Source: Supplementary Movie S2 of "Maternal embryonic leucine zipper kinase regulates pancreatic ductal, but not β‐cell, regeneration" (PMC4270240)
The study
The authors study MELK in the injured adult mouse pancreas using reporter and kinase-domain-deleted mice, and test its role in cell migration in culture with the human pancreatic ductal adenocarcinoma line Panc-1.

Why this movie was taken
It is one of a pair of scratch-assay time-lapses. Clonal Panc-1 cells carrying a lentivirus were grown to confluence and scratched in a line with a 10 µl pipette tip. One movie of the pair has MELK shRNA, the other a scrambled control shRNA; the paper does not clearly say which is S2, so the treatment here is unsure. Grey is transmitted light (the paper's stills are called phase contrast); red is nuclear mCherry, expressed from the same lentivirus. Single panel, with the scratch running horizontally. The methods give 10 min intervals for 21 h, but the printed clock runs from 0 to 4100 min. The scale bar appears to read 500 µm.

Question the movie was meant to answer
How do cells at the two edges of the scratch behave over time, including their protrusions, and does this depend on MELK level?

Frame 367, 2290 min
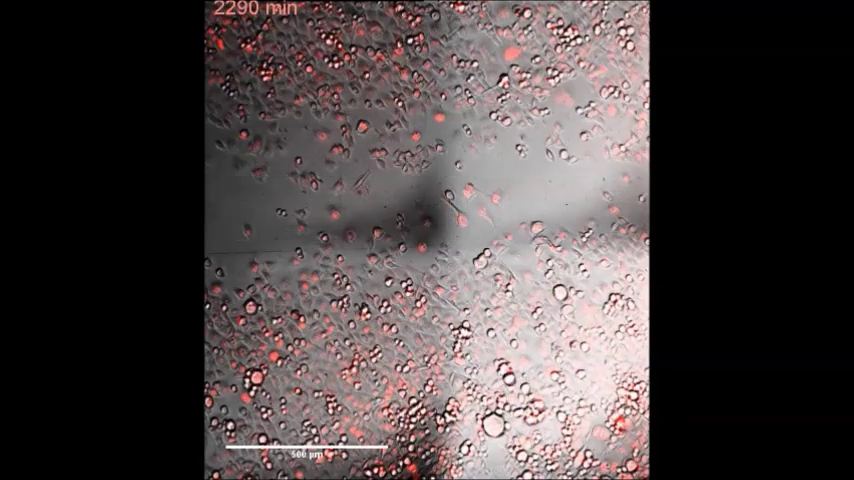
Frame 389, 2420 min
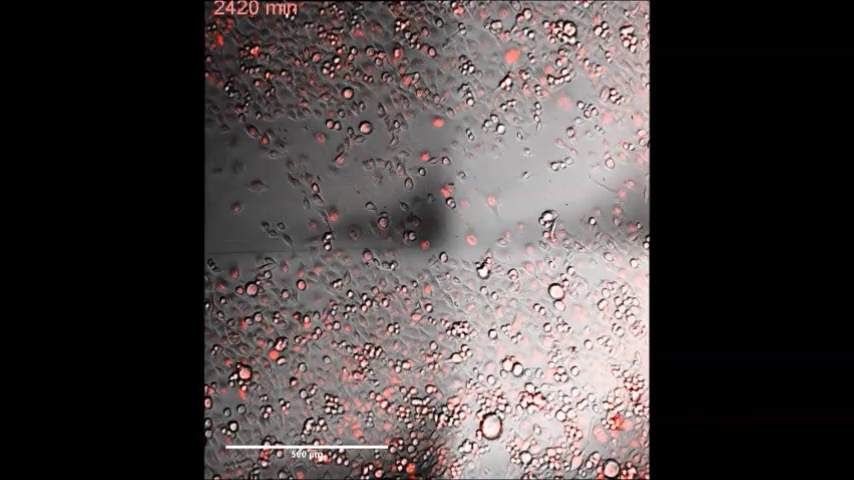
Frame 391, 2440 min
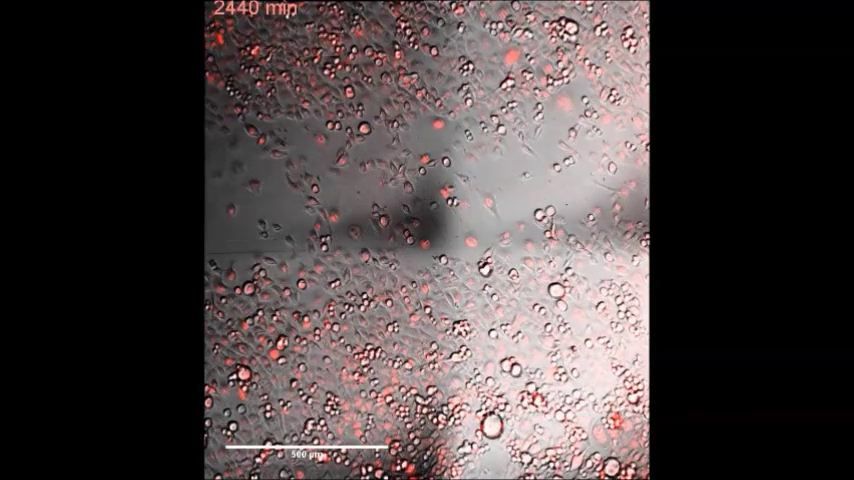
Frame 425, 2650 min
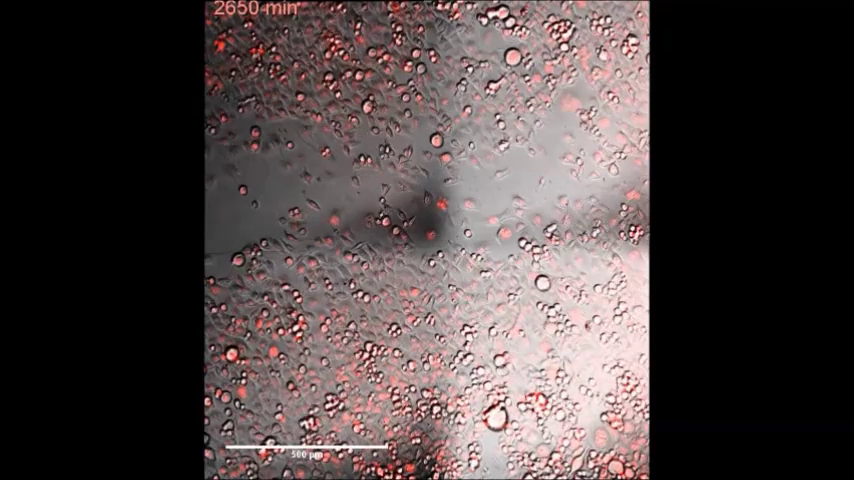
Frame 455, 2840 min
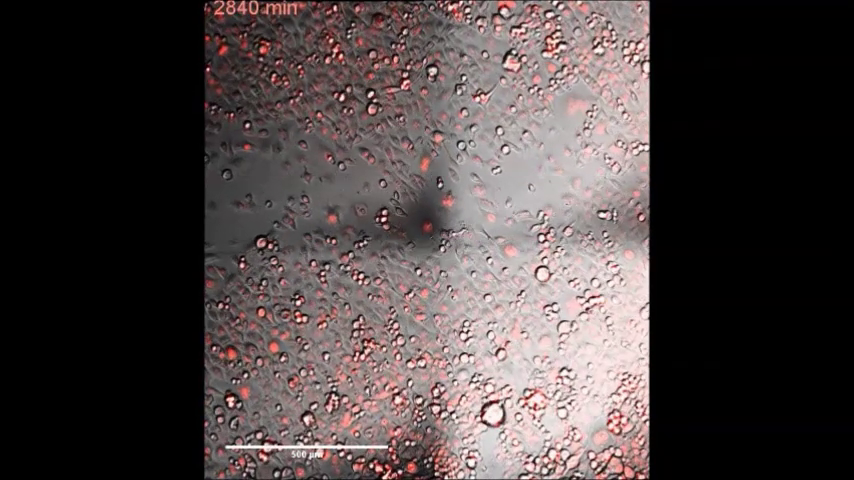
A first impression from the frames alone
A giant cell stays round for about 26 h, contorts within minutes, then returns to a smooth sphere. Seen: the flat cell rounds up to about 70 µm by 2290 min, stays single until about 3825 min, draws out into a lumpy body about 120 µm long around 3850-3860 min, and is spherical again by 3950 min through the end. Established: a normal mitosis lasts about an hour, and blebbing death does not usually end in a smooth refractile sphere. Inference: very long mitotic arrest followed by an abortive cortical contraction (attempted cytokinesis or mitotic exit) in a living cell. Secondary swelling after death is the main alternative. A one-off contraction after such a delay is unexpected.

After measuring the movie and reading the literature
Giant cancer cells seem to fail at dividing
Five of six giant pancreatic cancer cells followed by eye rounded up for 1.5 to 26 hours, broke into lobes for an hour or two and became one sphere again, and all four seen long enough afterwards flattened out again, which looks like a failed division, although no marker of division was filmed.

First the limit: nothing in these movies marks spindle, chromatin, cell-cycle state or membrane integrity, so division and its failure are inferred from shape.

A few very large flat cells with big red nuclei lie among ordinary Panc-1 cells. The first reader flagged one that rounded, stayed round for a day, contorted and became a sphere again. The pixels confirm it. The cell is a sphere by 2290 min and is tracked to the end. At 3838 min it distorts, at 3850-3862 min it is drawn out, at 3875-3900 min it is at least three lobes, and by 3938-3950 min the lobes have merged. The reader did not describe the lobes, which make a failed division more likely.

It is not one-off. Of six giant cells followed by eye in the two movies, five went round, lobed and back to one sphere: three in this movie, two in the companion with the other shRNA. All four seen for longer afterwards flattened again, most clearly cell F, with a bright red nucleus before and after. The sixth stayed round about 26 h. One small cell, for comparison, divided in about 75-100 min.

The repeats argue strongly against death with swelling, but the flagged cell itself is seen for only 2.6 h after re-rounding. Its red does not fall, though saturation weakens that test, and its core comes back about a quarter smaller. Other points against a simple story: only three of the five lobing cells had waited 14 h or more, the others 1.5 and 3.3 h; F looks blebbed rather than cleaved; in D the final merging was not seen; C and D keep patchy red while round, so envelope breakdown is not shown.

I favour failed mitotic exit in living giant cells (about 80%), as abortive multi-furrow cytokinesis or as slippage with blebbing. Detachment and reattachment without mitosis remains. Because both arms show it, MELK loss is not required.

The source paper's passages and Figure 6 do not report it and stop at 21 h, before the lobing. Failed division with reattachment in polyploid giant cancer cells (PMC9957731) and spontaneous furrow reversal (PMC2669054) are published. What is left is the long undrugged round phase before lobing and re-merging, in three cells, with survival seen in two. The deciding test is H2B, tubulin and cyclin B imaging of giant Panc-1 cells at low light dose.

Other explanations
1. Death with secondary swelling: about 5% for A. For: A ends as an unspread sphere, about a quarter smaller in core area. Against: 4 of 4 followed repeats re-flatten with red signal; A's red does not fall. No membrane or caspase test.
2. Mitotic slippage with blebbing and no true furrow: about 25%, counted inside the 80%. For: 14-26 h delays; F's blebs. Against: large nearly separate spheres in A, C and D.
3. Detachment and reattachment without mitosis: about 15%. For: many round cells lie on this culture; 26 h is long for an undrugged mitosis; C and D keep patchy red. Against: the same order in 5 of 6 cells, with lobing before re-flattening.
4. Another cell moving in, or a splice: under 2% for A. Frame differences show no splice; the sphere is seen forming from the lobes.
5. MELK knockdown as a necessary cause: under 10%. Both arms show it (3 cells in S2, 2 in S1). Arms are not firmly identified and numbers are too small to compare delays.
6. Phototoxicity or culture stress prolonging mitosis: not testable here; one small cell still divided in about 1.5 h late in S1.

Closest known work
Nearest opened: PMC9957731 (passages). Polyploid giant ovarian cancer cells undergo multipolar and restitution endomitosis; one loses nuclear signal, 'then attached again' and skips anaphase. A duration 'up to 7 h for the fifth' round is given in a passage I saw only in part. Same: giant tumour cell, failed division, reattachment. Differs: other cell type, real markers; lobing and re-merging were not described in the passages read.

PMC2669054 (opened): myxofibrosarcoma video; constriction stops and reverses, leaving one multinucleated cell. Same: spontaneous furrow reversal without drug. Differs: described for mononuclear cells, one furrow, no long round phase in the passages read.

PMC6721694 (opened): heat-stressed cells become polyploid by slippage, cytokinesis failure or fusion. Differs: needs heat.

PMC4891019, PMC3006339: abstracts in search results only; cytokinesis regression after chrysotile, and slippage or death under drugs.

Left as new: only the 14-26 h round phase without drug before lobing and re-merging, in 3 cells, with re-flattening seen in 2 of those 3.

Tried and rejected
Whole-movie ring detection found A cleanly, but in S1 gave mostly border detections and missed known cells, so B-F were picked by eye and only seeded tracks used the detector. It is not a census: other large round cells are visible and were not followed, and no frequency is claimed. Radius outputs for B-E sit at or near the lower limit, so their sizes are not reported. E's score dips several times (around 2680, 3040 and 3400 min) and falls at the end; those dips were not viewed frame by frame, so a brief lobed stage in E is not excluded. The red ring in A is a display-saturation pattern, not localisation. Lobed red bodies at the lower right of S2 look like cell clumps and were not counted. The reader's 'one-off' reading is rejected by the repeats.

